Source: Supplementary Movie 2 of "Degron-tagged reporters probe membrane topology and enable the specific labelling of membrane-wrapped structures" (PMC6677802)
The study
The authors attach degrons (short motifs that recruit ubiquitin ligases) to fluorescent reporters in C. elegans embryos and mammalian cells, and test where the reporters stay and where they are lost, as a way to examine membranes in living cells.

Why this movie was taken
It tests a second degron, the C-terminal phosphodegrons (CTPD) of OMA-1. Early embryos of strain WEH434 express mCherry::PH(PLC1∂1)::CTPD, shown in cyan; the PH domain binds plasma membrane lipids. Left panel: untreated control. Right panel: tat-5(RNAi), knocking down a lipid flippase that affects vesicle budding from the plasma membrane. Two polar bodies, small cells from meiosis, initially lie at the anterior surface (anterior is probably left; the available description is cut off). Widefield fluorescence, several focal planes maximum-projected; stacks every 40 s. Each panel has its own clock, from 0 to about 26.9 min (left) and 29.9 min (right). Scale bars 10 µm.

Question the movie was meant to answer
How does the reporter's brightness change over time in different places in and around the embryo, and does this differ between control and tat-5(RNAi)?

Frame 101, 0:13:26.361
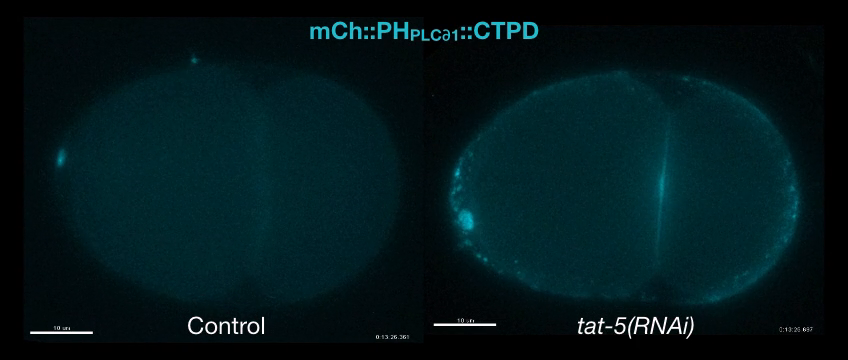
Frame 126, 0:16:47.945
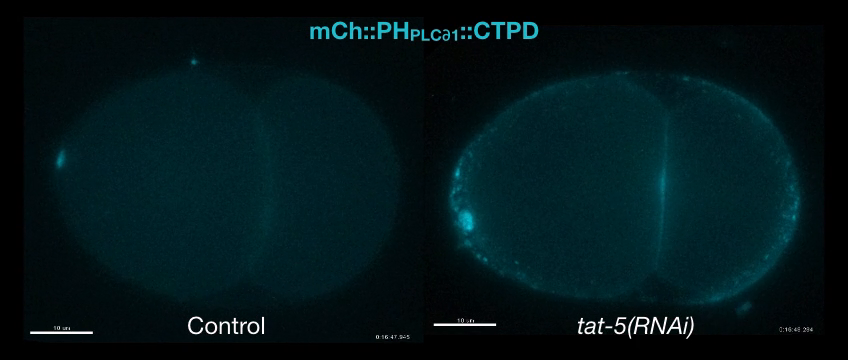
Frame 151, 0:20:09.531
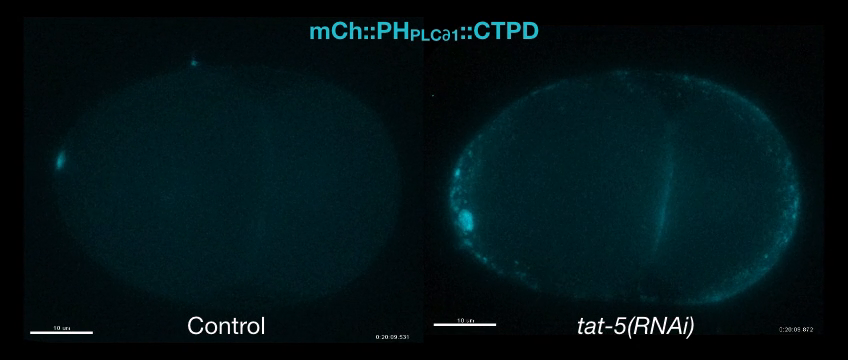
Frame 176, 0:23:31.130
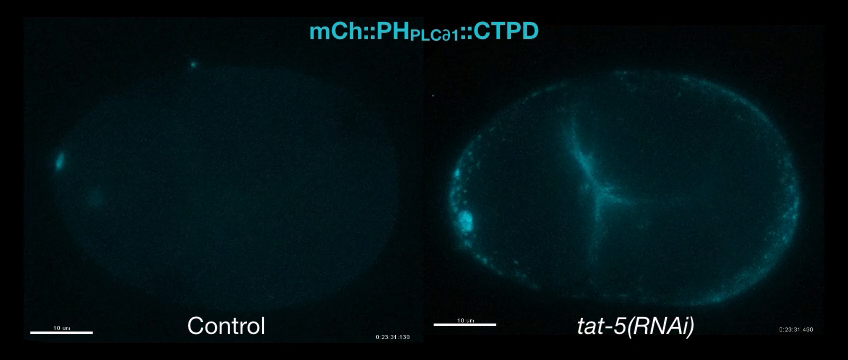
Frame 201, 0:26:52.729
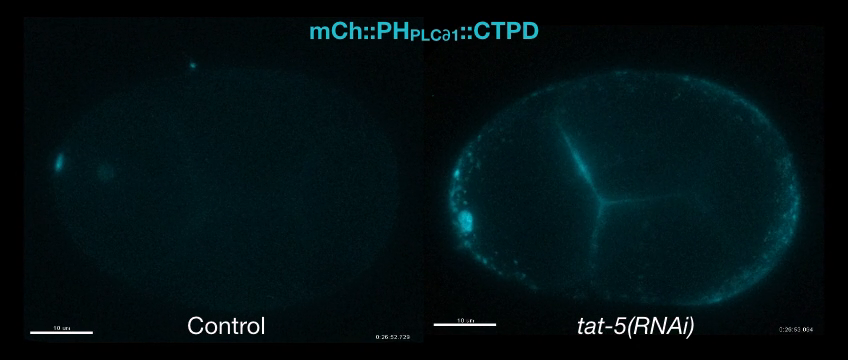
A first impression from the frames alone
The AB furrow seems to gather reporter-bearing material from the surface and carry it between the daughters. After most cytoplasmic reporter is gone, a broad diffuse patch appears at AB's outer surface by about frame 161. It becomes a V-shaped furrow tip at 166, and the bright, ragged arm meets the old contact by 172-176. Signal is thus concentrated at the surface before the contact is complete. Inference: the contractile ring or the flow feeding it drags or traps extracellular vesicles, so division itself would deliver vesicles to new contacts. Furrow folding, an en-face view and PI(4,5)P2-rich membrane could add signal, but the control, which probably divides AB at a similar time, shows no comparable bright furrow. Individual vesicles are not resolved.

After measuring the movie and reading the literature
Dividing cell's furrow gathers surface vesicle-like material
In two worm embryos that shed too many membrane vesicles, glowing material leaves the surface of the dividing front cell just as its cleavage furrow lights up far more than in normal embryos; in one of them a patch can be seen sliding to the furrow.

What could not be tested comes first: no cortical marker, no single-vesicle tracking and no true 3D exist in these movies, so the carrier and the identity of the moving material are inferred. There are two tat-5 embryos, one per movie.

When AB divides, the new furrow becomes far brighter than normal in 2 of 2 tat-5 embryos and 0 of 2 controls. In Movie 2, sampled every 40 s, a patch on the anterior-dorsal surface of AB travels about 9-10 um in two minutes, narrows, and leaves the rim as the furrow tip lights up. The tip rises to 3.8 times cytoplasm while the old AB-P1 contact is not drained.

Movie 1 uses another degron. Its control still has plenty of membrane reporter, and its furrow tip rises only 1.5-1.7 times as far above cytoplasm as the free membrane, about what two apposed membranes give; in tat-5 the figure is 10-17. I then tested surface depletion. The anterior AB rim falls from about 20 to 2 units above cytoplasm just as the furrow brightens, while cytoplasm is constant and the undivided P1 rim barely changes. That fits gathering from the surface.

Several results limit this. The control AB rim also loses signal, more gradually, so depletion alone is not diagnostic. A clean moving patch was measured in only one of the two AB divisions, and the first division shows a bright contact with no travelling patch. Visible surface loss is much smaller than the furrow's gain, so out-of-plane surface or new budding must supply much of it. Distinct rim puncta, which the first reader's wording would include, do not move; they are probably held by the eggshell.

Released vesicles are the likely cargo. Fig. 4d shows PH reporter surviving at the tat-5 ABa:ABp contact while clathrin inside the cell is degraded. But filopodia carrying the same PH domain reappear at cytokinesis in normal zygotes, so the moving patch could be attached membrane.

The paper reports vesicles between cells and in Fig. 3b shows the bright contact, without the furrow frames; Figs 2 and 4 and Supplementary Fig. 2 show stills. Ring-directed flow in AB is known (PMC10709429). What is left is the combination: surface material converging on the AB furrow in vesicle-shedding embryos. It is real and modest, and the claim that division drives it remains a hypothesis.

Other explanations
1. Budding in place at the furrow. For: gain exceeds visible rim loss; P0 contact brightens without a travelling patch. Against: does not explain the moving patch or the abrupt AB rim loss. About 0.25 as main source; can coexist with transport.
2. Still-attached plasma membrane (filopodia, ruffles, tethered buds) rather than released vesicles. For: PH-labelled filopodia reappear at cytokinesis in normal zygotes; some reporter persists on the membrane; in Movie 1 degradation has hardly begun. Against: bright furrow absent in 2 controls; contact material protected in Fig. 4d. About 0.3 for the moving patch.
3. Furrow folding or double membrane alone. For: control pseudocleavage furrows reach 106-149 over about 95; control rim also falls. Against: 10-17 versus 1.5-1.7. About 0.08.
4. Focus or en-face view as the cell skews. Could enlarge the diffuse stage and some rim loss. Single-plane Fig. 3b shows the bright endpoint. About 0.07 for the whole effect.
5. Redistribution from the old AB-P1 contact: its signal did not fall while the arm formed (51,633 to 55,256); may feed the junction. About 0.05.
6. Second polar body: in control it stays a compact disc. About 0.03.

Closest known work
Nearest opened: PMC10709429 (passages): ring-directed cortical flow in dividing zygotes and AB, and large beads stuck to the AB surface obstruct it. Same cell and kind of flow; no vesicles.
PMC6677802 (source, passages and figures): same embryos and bright contacts; route not described.
PMC6679585 (passages): PH-labelled filopodia mimic patches and reappear at cytokinesis; double membrane at the furrow; normal zygotes.
PMC7385141 (passages), PMC10082395 (opened), PMC9520342 (passages): vesicle overproduction in tat-5 or pad-1 loss, static counts, no furrow transport.
PMC6063732: abstract only; cortex compressed in the ring.
The original 2011 and 2018 tat-5 papers were not returned by search and not read.
Left as new: surface material in tat-5 embryos converging on the AB furrow as it closes, while puncta at the rim stay put.

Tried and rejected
Rim puncta as the moving cargo: stationary, method validated.
Intensity budget: fails; arm gain far above visible rim loss, Movie 1 thresholded signal grows fourfold; projection prevents a true budget.
Rim depletion as a tat-5-specific sign: rejected, control rim also falls, though more gradually.
Clean patch track in Movie 1: not obtained.
Same route at the P0 division: no travelling patch.
Old contact as donor: not supported.
Poorer degradation in tat-5: cytoplasm is similar in both Movie 2 panels.
Later divisions in Movie 1: contacts bright, too crowded to follow.

